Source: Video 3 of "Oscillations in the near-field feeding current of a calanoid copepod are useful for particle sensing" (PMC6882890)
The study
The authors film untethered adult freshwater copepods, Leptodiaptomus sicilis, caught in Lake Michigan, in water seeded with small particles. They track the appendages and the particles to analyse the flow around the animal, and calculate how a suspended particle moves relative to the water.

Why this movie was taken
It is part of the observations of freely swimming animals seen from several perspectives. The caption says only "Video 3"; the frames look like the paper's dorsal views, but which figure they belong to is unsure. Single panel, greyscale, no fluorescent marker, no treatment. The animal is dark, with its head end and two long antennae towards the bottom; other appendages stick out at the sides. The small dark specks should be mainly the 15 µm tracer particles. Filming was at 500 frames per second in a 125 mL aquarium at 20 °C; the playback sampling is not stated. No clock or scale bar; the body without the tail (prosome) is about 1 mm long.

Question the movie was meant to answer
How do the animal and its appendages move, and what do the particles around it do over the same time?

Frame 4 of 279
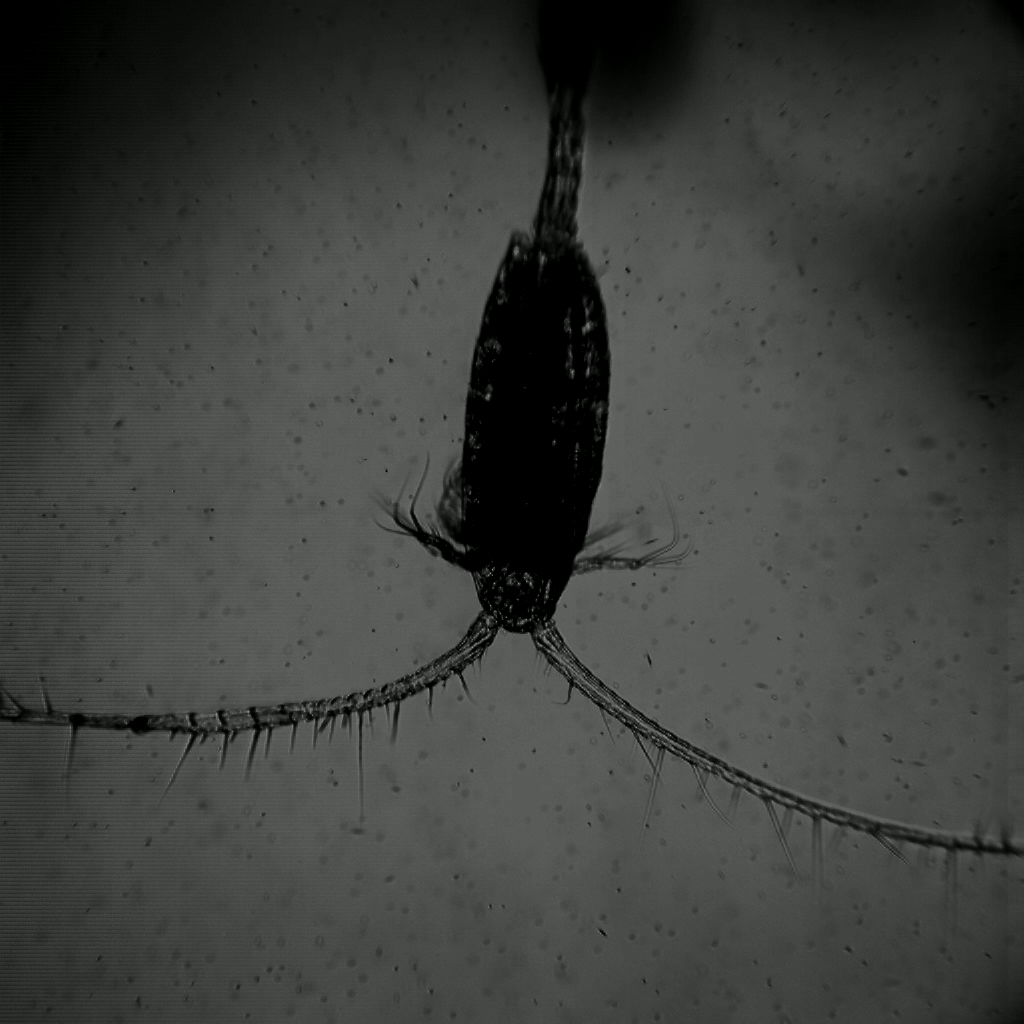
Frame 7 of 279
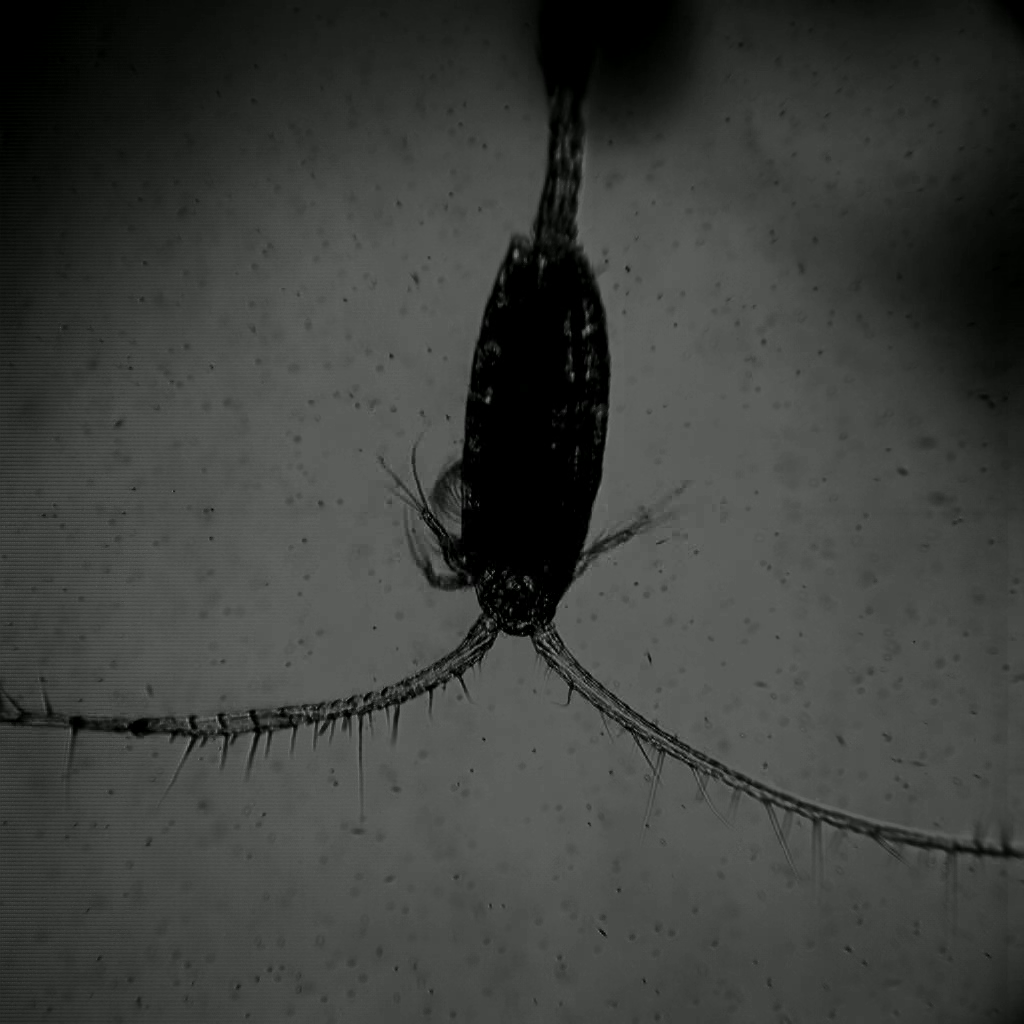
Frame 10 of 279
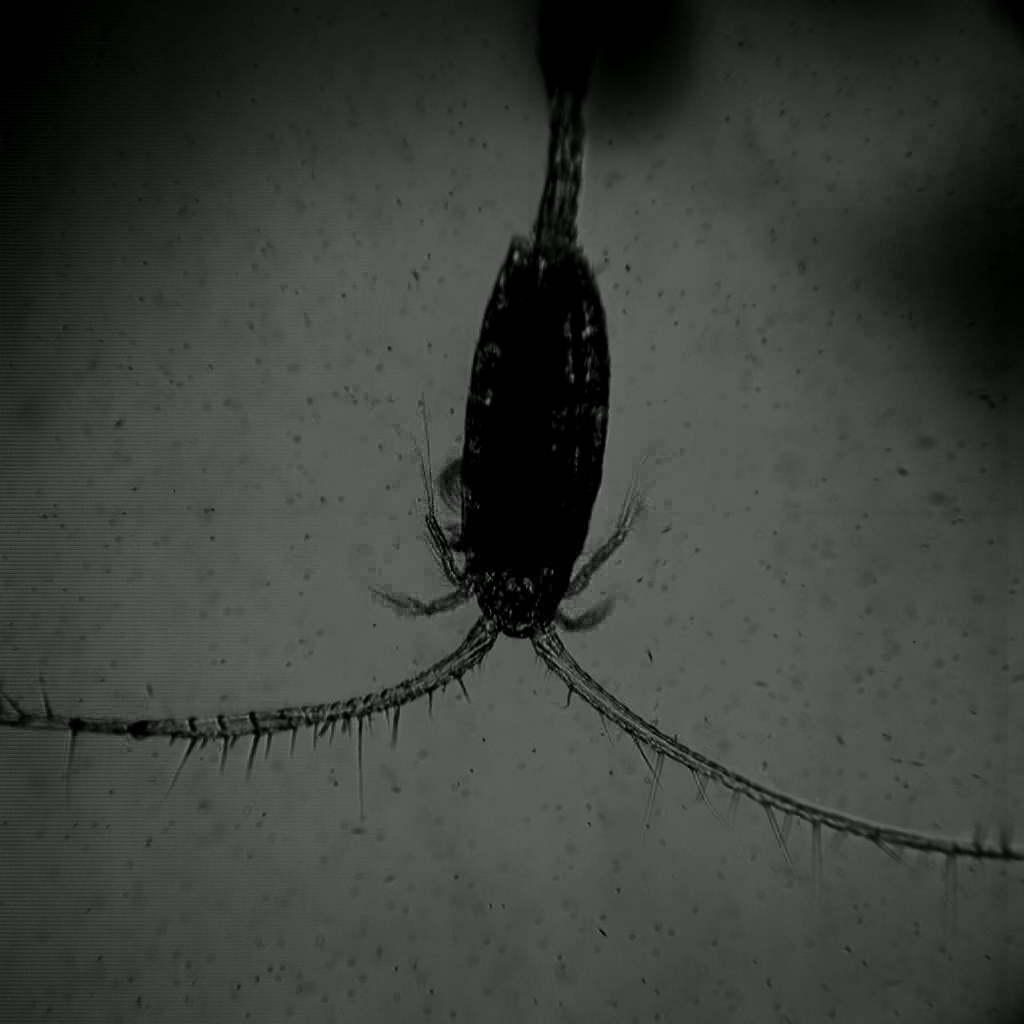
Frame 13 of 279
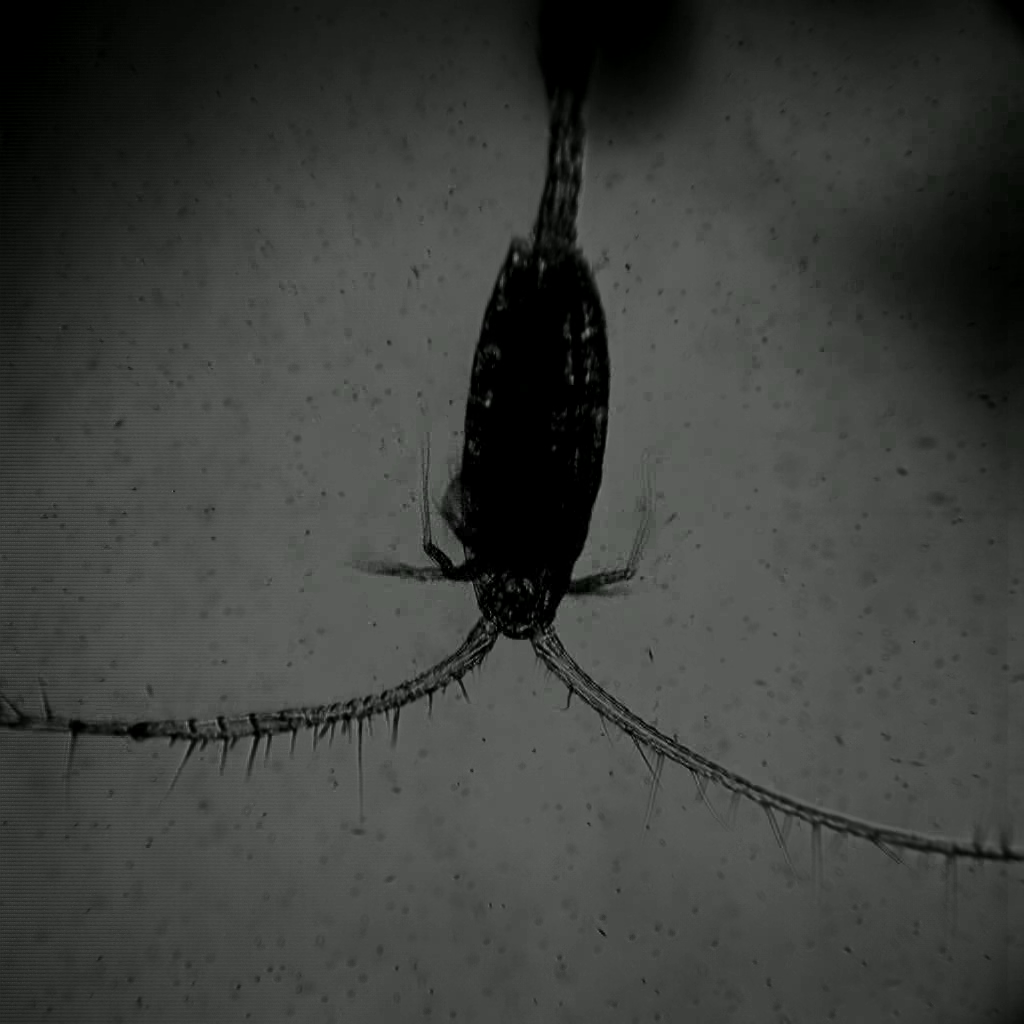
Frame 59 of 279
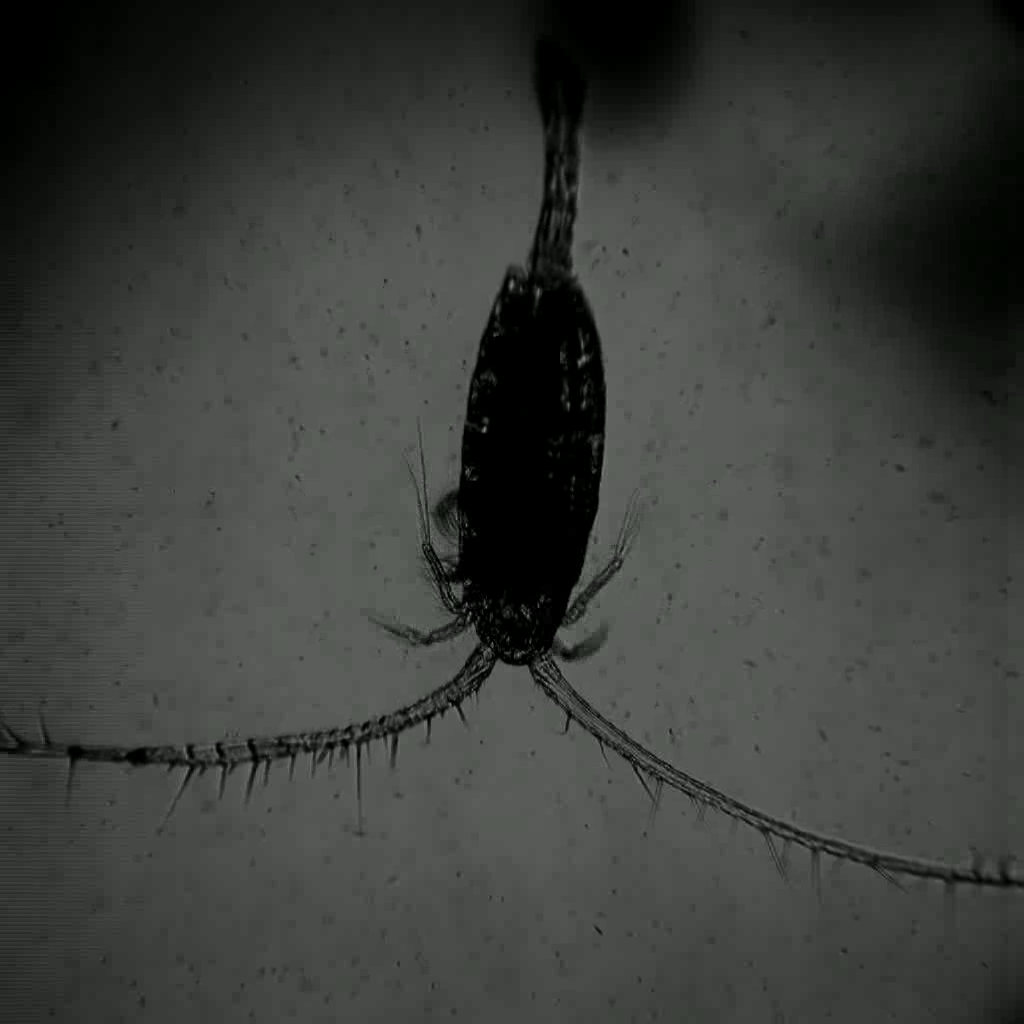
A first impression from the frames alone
The near-field current is a beat-locked oscillation on top of a steady drift, and could carry information about particles. Seen: tracers at about one body width stream tailward in pulses without reversing on average. A rod-shaped particle at the limb tips is first pushed outward (frames 4-7) and then jumps tailward by about 3% of a prosome length (frames 7-10). Distant specks hardly move, so the oscillation is confined to the near field. Established: in an oscillating flow, a particle larger than the tracers or of different density does not follow the water exactly, and copepod setae respond to small water disturbances. Inference: the stroking may both transport food and 'shake' it at about 41 Hz (if no frames were skipped), so that particle slip makes a periodic disturbance near the setae. That would be active sensing as a by-product of pumping. The movie shows the oscillation but not the slip.

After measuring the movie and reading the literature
Copepod limbs make nearby water pulse
Specks within about half a millimetre of one swimming copepod's beating limbs jiggle at the limbs' own rhythm of about 40 beats per second while drifting past; the source paper already reports this and already proposes it as a way of sensing food, but its calculated sensing signal looks several times too large.

What could not be tested comes first: nothing in these films shows a particle slipping through the water, or the animal noticing it. My one attempt, comparing darker and fainter specks, was too scattered to decide (36 pairs).

What is seen is a pulse in the water beside the feeding limbs. I tracked specks through all 279 frames of one animal. The limbs beat at 40.3 Hz if the file keeps every 500 fps frame. Compression refreshes at 33 Hz and could imitate a pulse, so I asked which rhythm each speck follows. Near the limbs, 70 of 92 tracks follow the beat and 7 the codec; far away, 32 of 215 follow the beat, which is chance, and 120 the codec. The swing falls from 3.6 um close in to about 1 um at half a millimetre, and only 54 of 192 tracks stand clear of noise at 0.63-0.84 mm. It rides on a drift of similar speed, with backward motion in only 1-3% of near frames. The rod moves as described, though it crosses the setae and may have been touched. The lateral film repeats the effect at 34 Hz in 93 of 113 dorsal and 124 of 158 anterior tracks. Behind the animal it is weaker but present, 160 of 247, so it is not strictly confined.

None of this is new. The source paper's title states it, Fig 1 plots it, Fig 2b shows it from above, and Eq. 1 with Figs 3 and 4 makes the same sensing argument.

The calculation behind the sensing idea is doubtful. One term of the slip formula is printed as 1+2tau; with the square root it matches an independent equation of motion. The enlarged Fig 3a follows the printed version, about six times too high at 34 Hz. The paper also uses a water amplitude of 150 um, whereas specks here move 2-4 um. With both changes a 28 um alga slips by under 1 um/s, against a threshold of 20 um/s. In the paper's favour, its own amplitude still gives 25.7 um/s for a dense cell before damping, and I could not track water at the limb surface.

The head and antennae also shake at the beat, in 183 of 201 features here and 99 of 104 in Video 1. I did not see this in the paper. Its share in moving the water, or in masking signals, is untested.

Takagi and Strickler model sensing through strain, without density difference. Neutral and dense particles of one size, close to the limbs, would decide between the two.

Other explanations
1. Codec refresh mistaken for oscillation: real (120 of 215 far tracks) but only 7 of 92 near tracks. 2% as the full cause.
2. Body recoil rather than limbs moving the water: recoil is real (183 of 201 features here, 99 of 104 in Video 1). It is about 2 um, less than the 2.7-3.6 um nearest the limbs, so sole cause 5%, contributor about 50%. Not separated. The 16 coherent tracks ahead of the head lie close to the antennae and may include antenna features, so I do not use them.
3. Setal contact or depth change: plausible for the rod, which overlaps the setae at frames 5-6, 40%; under 5% for the tracks as a whole.
4. Strain around a particle instead of density slip: rough oscillating strain 1.7 per s gives about 23 um/s at the surface of a 14 um radius particle, before decay with distance. Larger than corrected slip; modelled by Takagi and Strickler; untested here.

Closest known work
PMC6882890 (opened, read): same observation, same interpretation, same films. It analysed 15 oscillating lateral trajectories and set the water amplitude to 0.15 mm from observation/prosome length. Left over: amplitude against distance, recoil, and the check of the slip formula.
PMC7021710 (Takagi and Strickler 2020; opened, passages): nearest other paper; sensing by self-made unsteady flow, vibrating copepod appendages included, works for inert particles through strain. Plate model, no tracer data.
PMC3483301 (copepod nauplii, prey detection): abstract opening only, not opened.
One search found no correction to the source paper; this is weak evidence that none exists.

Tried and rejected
Whole-image spectrum: swamped by drift and codec refresh. Antenna template tracking: match fell to 0.2. First phase estimate: unreliable at the edges, replaced. First Video 1 tracking caught body texture, including its 'far' group, redone with a mask. Dark/faint slip test: undecided. Keyframe-only fit: noisy. Rod lost when merged with setae. Exponential length of about 300 um: includes noise-floor points, so not used. Coherent tracks ahead of the head as recoil evidence: withdrawn, possible antenna features.

